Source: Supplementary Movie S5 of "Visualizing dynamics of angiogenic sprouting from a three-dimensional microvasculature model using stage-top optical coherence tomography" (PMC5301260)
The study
The authors build tubular microvessels by lining a needle-formed channel in collagen gel, inside a PDMS microdevice, with human umbilical vein endothelial cells (HUVECs). They test stage-top optical coherence tomography (OCT) as a stain-free way to follow these living 3D cultures over days.

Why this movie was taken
It follows part of a microvessel made with a 200-µm needle, after 2 days of pre-culture, in medium with VEGF (50 ng/mL) from day 0. There is no fluorescent marker: contrast is scattered light. In the OCT sections cells are strong white, collagen grey and the lumen black; image filtering was used to suppress the collagen signal. Sections (voxel 2.56 µm) were rebuilt into greyscale 3D views in ImageJ. Single panel, tube seen obliquely with one cut end facing the viewer. The caption gives days 0–7; the file has 8 frames, so probably one per day, but no clock or scale bar is visible in the frames checked.

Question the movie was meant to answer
Does the shape of the vessel wall and lumen change over a week with VEGF, and if so how, where and when?

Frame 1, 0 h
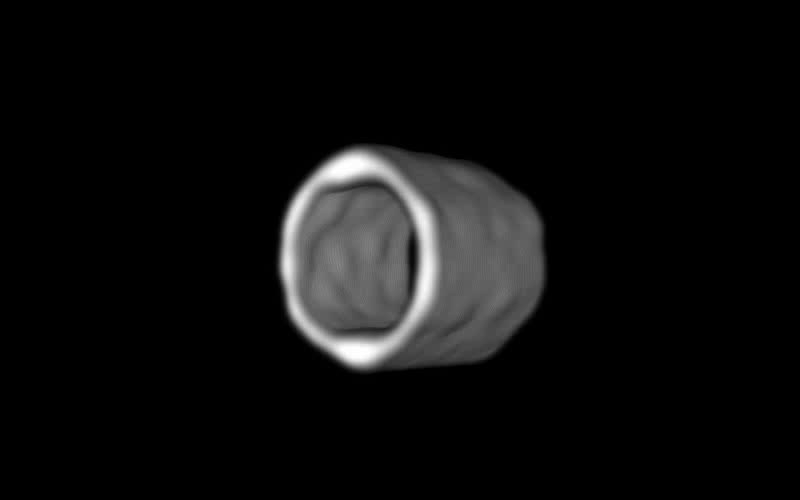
The endothelial cells of this microvessel have formed a continuous tube around an open lumen, the quiescent-looking starting state expected after two days of pre-culture. HUVECs lining such a channel normally grip collagen through integrins on their basal side and join neighbours through VE-cadherin junctions, making a thin barrier with its apical face toward the lumen. The gel outside provides both support and a matrix they can invade.

VEGF, acting mainly through VEGFR2, is known to loosen these junctions, promote survival, division and migration, and drive some cells to become protease-secreting tip cells that lead sprouts into collagen. The experiment asks whether a week of VEGF makes this wall sprout, widen, narrow or simply persist.

At day 0 the cut end shows an unbroken, slightly oval ring of scattering cells, and neither wall surface carries a clear sprout or opening into the gel. Shallow ridges and grooves on both faces probably reflect uneven cell cover or the texture of the moulded collagen; single cells are not resolved. The brighter, thicker-looking top and bottom need not mean stacked cells, since OCT scatters back more strongly where the wall faces the beam, and blur exaggerates the thickness of a thin endothelium.

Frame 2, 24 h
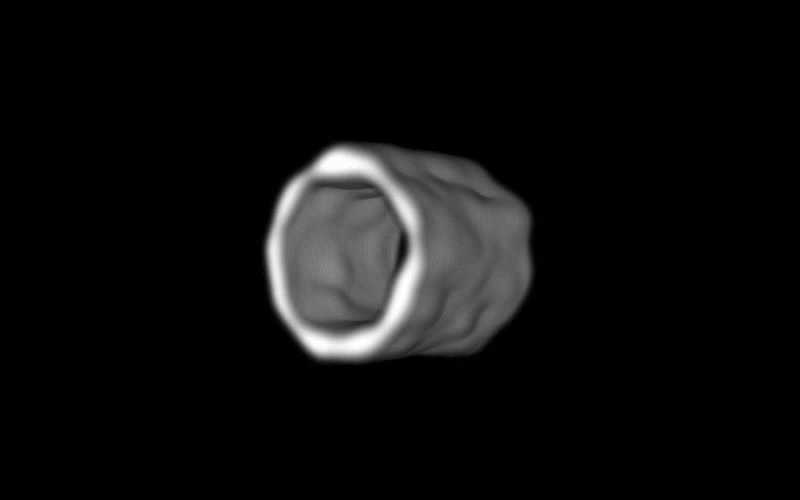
The endothelium has begun to remodel unevenly during its first day in VEGF, but it remains a closed tube with an open lumen of about the same calibre. The smooth oval ring has become angular, and the wall is thicker on the lower flank facing us, where the lumen outline is straightened. Deeper grooves and broader bulges run along the outer face, and the folds inside have been rearranged, so the change extends along the segment.

In flat HUVEC cultures, VEGFR2 signalling remodels VE-cadherin junctions within 10–20 minutes and lowers myosin tension at them; cells then elongate and migrate faster by 24–30 h (PMC5738342). Cells here are therefore probably shifting past one another, bunching locally and pulling on the soft collagen; some division could add to the thicker patch. A slightly different cut plane could also alter the ring, though less easily the folds along the tube. No bulge is yet narrow or long enough to call a sprout, and without a VEGF-free vessel here, the cause stays unproven.

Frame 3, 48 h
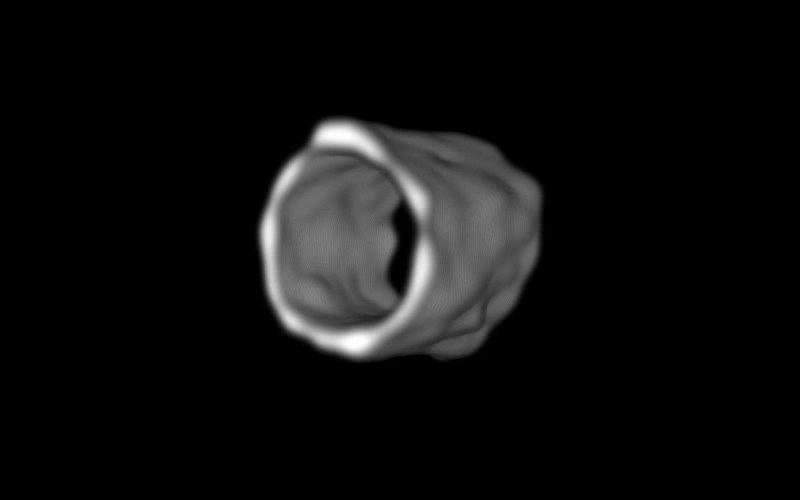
The endothelial tube is now widening as well as reshaping. At the cut end the lumen has grown by about a sixth in both height and width, and the outer outline by about a tenth, while the wall looks slightly thinner and dimmer along much of the ring. Cells are probably spreading over a larger perimeter and pushing or pulling the collagen outward. Endothelial cells elsewhere make such room with membrane-bound proteases such as MT1-MMP and actomyosin traction, but neither is visible here.

The wall now alternates between thick patches and thin necks, and yesterday's thick lower flank has slimmed, which favours cells redistributing over lasting local growth. The necks could mark stretched cells or loosened junctions, though weak scattering would look similar, and wall signal has fallen by about a seventh. The black gap inside is the far open end seen through the wider lumen, not a hole.

A sharper-edged lobe bulges outward low on the far part of the tube, perhaps early invasion, but it is too broad to call a sprout.

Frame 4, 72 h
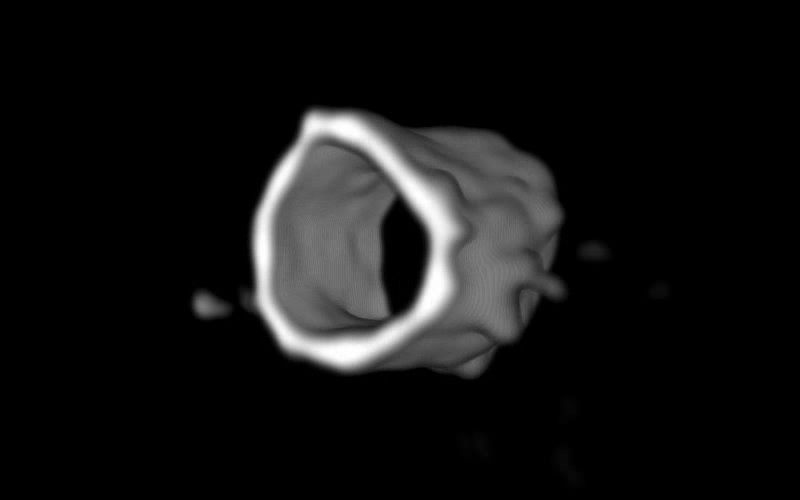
The endothelium has moved from reshaping its wall to invading the gel: a narrow, finger-like process now projects from the far part of the flank facing us, the first structure I would call a sprout. Blunt knobs stand out nearby, the top of the cut ring has been drawn into a corner, and the low lobe seen yesterday has become more pointed, which supports reading it as early invasion. In other VEGF-driven sprouting, tip cells extend protrusions and digest collagen while followers stay attached. That is probably happening here, but tip cells cannot be identified and the sprout's lumen, if any, is unresolved.

The lumen has also widened by nearly another tenth in height and width, so the wall keeps expanding while sprouting begins. The wall looks nearly half again as thick and its thin necks have filled, but its scattering has strengthened by about a fifth at the same time. A stronger signal would thicken the rendered wall, so division or cell enlargement need not be invoked, although either could contribute.

Separate scatterers have appeared in the gel on both sides. They may be migrating cells or sprout segments with undetected thin connections, but a stronger overall signal could equally have lifted unsuppressed collagen or debris into view.

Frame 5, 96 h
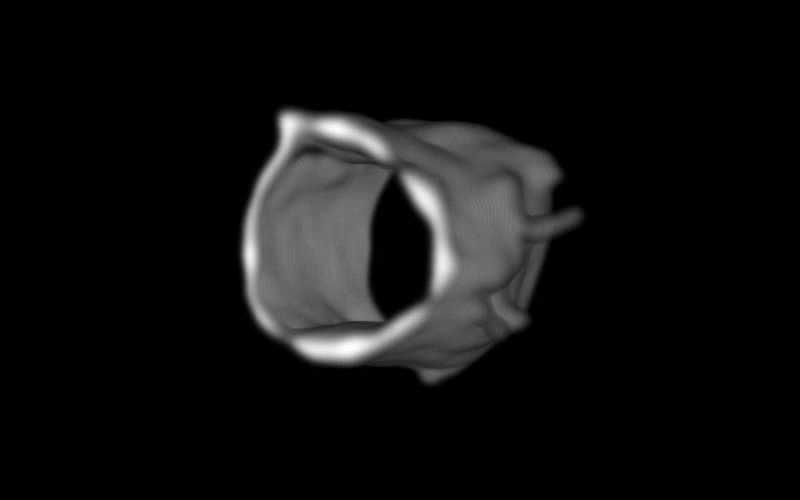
The endothelium keeps invading the collagen while its main wall looks thinner again. A slender process, longer than yesterday's sprout, now reaches from the far part of the flank facing us, with a shorter stub below it; the low lobe is a pointed spur, and the corner at the top of the cut ring has sharpened. The long process sits higher than the 72 h sprout, so it may be that sprout displaced or a new one. Either fits leading cells advancing by traction and collagen digestion, though tip cells and sprout lumens remain unresolved.

The lumen is roughly a tenth wider sideways, and thick patches of wall are again separated by thin, dim necks. Cells have probably spread over a larger perimeter or moved into sprouts. The necks narrow to little more than the faint signal of the tube surface, but no gap can be followed through the wall, so openings are unproven.

The thinning and the loss of yesterday's separate scatterers come together with a drop of about a fifth in wall signal. Weaker OCT detection could explain both, so neither shows that cells left the wall or the gel. The longer sprout is the firmer evidence, because it extends despite the weaker signal.

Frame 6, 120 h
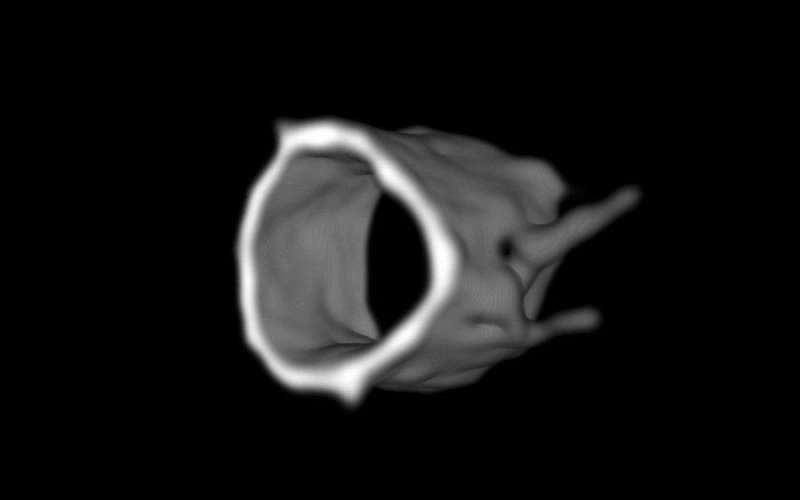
The endothelium is now extending established sprouts faster than it reshapes its main tube. The slender process on the far part of the flank facing us has roughly doubled in visible length and broadened at its root, and the stub below it has become a second finger. The upper sprout now spans about half the tube's diameter, probably around 100 µm, which suggests follower cells behind a leading cell, though one very elongated cell is possible. A dark pit beside its root could be a recess between sprout and wall, or an opening; a sprout lumen is not shown.

A new spur points into the gel from the bottom of the cut ring, while the farther low spur is gone. It may have retracted, or the cut plane may have shifted.

The tube is slightly taller and its thin necks have filled again. Division could help, but wall thickness has now swung back and forth daily, so signal strength probably contributes; it cannot easily explain the sprouts' directed lengthening.

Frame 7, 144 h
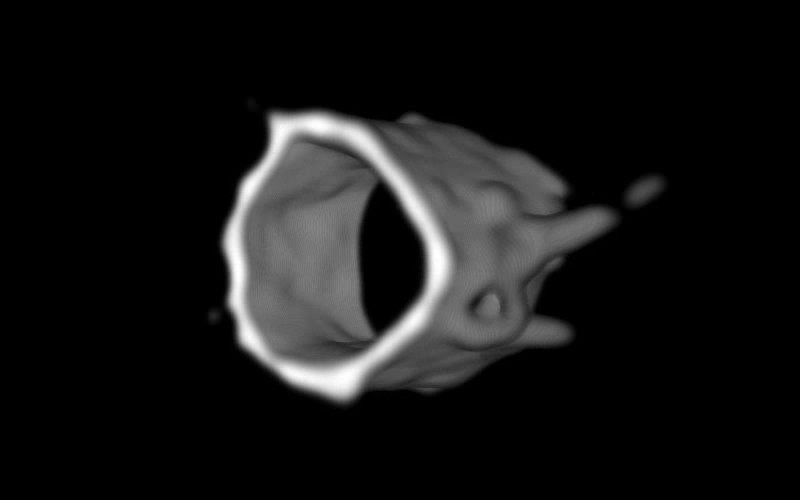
The upper sprout has probably reached deeper into the gel, although its shaft now looks interrupted. The continuous part is shorter and stouter, but an elongated scatterer lies along its axis, occupying the place of yesterday's tip and extending slightly beyond it. It is most likely the leading cell or distal segment, still joined by a neck too thin or weakly scattering for OCT to detect; a real break is possible. The lower finger is also shorter and stouter, with no segment beyond it, so it may have partly retracted or its followers may have bunched toward the root.

The pit beside the upper root has closed to a shallow shadow, which weakens a lasting opening there. Lower on this flank, where there was a groove above a ridge yesterday, a rimmed pit now surrounds a brighter centre; it could be a knob in a recess, or a small opening showing the inner wall beyond.

The main lumen has widened only slightly, but the opposite flank has become bumpy and angular, and the bottom spur has broadened into a corner. Outward remodelling there is probably beginning, without a clear sprout. Faint isolated scatterers nearby remain ambiguous.

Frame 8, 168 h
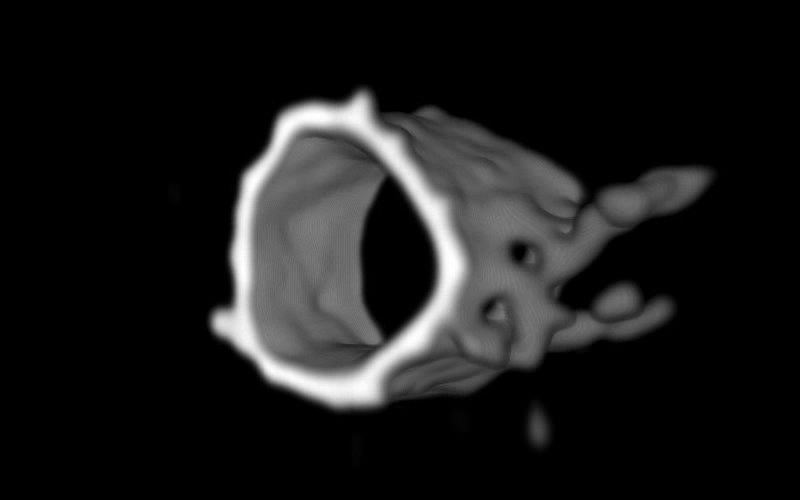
The endothelium is sprouting more strongly than at any earlier time, and from more of its circumference. The upper sprout is now continuous with the segment that looked detached yesterday, and its tip reaches farther into the gel. Its shaft is beaded, with swellings separated by narrow waists, so a thin neck probably escaped detection at 144 h, although rejoining is possible. The lower sprout has also lengthened well beyond its 120 h reach, with a rounded knob beside its shaft, perhaps a follower cell or a branch. Both sprouts now look long enough to be multicellular.

A new spur rises from the top of the cut ring and a knob projects from the opposite flank, adding to the corners and bottom spur seen earlier. Two deep pits mark the sprouting flank: yesterday's rimmed pit persists, and another has reopened near where the upper pit had closed. They could be wall openings, sprout mouths or recesses beneath bridging cells.

The main lumen stays open and is only slightly larger, by about a tenth in area, while its wall looks thicker, perhaps partly from the stronger signal. Over the week, widening was fastest first and sprouting then dominated; VEGF's causal role still needs a control.

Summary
The HUVECs form a tube whose cells adhere to one another and to collagen, enclosing an open lumen. VEGF is known to remodel junctions and promote motility, division and matrix digestion, so the same wall can enlarge or send leading cells into the gel. At 0 h the tube was nearly smooth. It became angular by 24 h and was wider by 48 h, with the wall alternating between thick patches and thin necks, which suggests cells were shifting and spreading. A narrow process first entered the gel at 72 h. By 96 h the lumen was clearly larger, and by 120 h two sprouts extended from the far part of one flank. At 144 h the upper one looked interrupted, but a segment on its axis already reached slightly past its former tip, so it was probably joined by an undetected neck; the lower one looked shorter. By 168 h both were continuous and reached farther than before, more projections arose around the ring, and pits marked the sprouting flank. The main lumen stayed open throughout.

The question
Yes, the vessel's shape changes. The movie answers clearly for the large-scale form and only partly for cause and mechanism. The lumen enlarges from 48 h and ends about half again as tall and as wide, so its apparent area roughly doubles. Widening is fastest between 24 and 72 h, when the area grows by about half, and then continues more slowly to 168 h. The study's rotating views of a whole 2 mm vessel of the same needle size agree: if the rendered length is 2 mm, its outer diameter rises from about 170 µm on day 0 to about 255 µm on day 7. The outer wall becomes angular by 24 h and sprouts from 72 h, with the longest sprouts on the far part of one flank (96, 120 and 168 h) and smaller corners, spurs and knobs elsewhere from 72 h on. Apparent wall thickness rises and falls with signal strength, so it gives no reliable trend. No VEGF-free vessel is shown in this movie or the study's other movies, so these changes cannot be attributed to VEGF, and neither cell behaviours nor sprout lumens are resolved.

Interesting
First, the two long sprouts arise close together on the flank facing us. Local collagen weakness, uneven VEGF or Notch-mediated selection of leading cells could explain such grouping. However, the outside of the opposite flank is largely hidden, and end-on views of the whole day-7 vessel show sprouts on all sides, so the clustering may be local or an effect of viewpoint. Mapping sprout positions around replicate vessels against collagen structure and VEGF gradients, with and without Notch inhibition, would test it.

Second, pits lie near the sprout roots. An upper one is present at 120 h, shallow at 144 h and deep again at 168 h; a lower one appears at 144 h, where a groove lay at 120 h, and persists. They could be sprout mouths, wall openings or recesses beneath bridging cells. I am moderately sure they are real surface features, but unsure they reach the lumen. Perfused fluorescent dextran with VE-cadherin confocal imaging would decide.

Third, the main tube enlarges fastest before long sprouts dominate. Spreading, division or collagen remodelling could make room first, and sprouting might later draw cells from the wall. The order is fairly clear, but the tube goes on widening slowly while sprouts grow, and a link between the two is a guess. Nuclear tracking, EdU labelling, and separate inhibition of proliferation, MT1-MMP and contractility would test it.

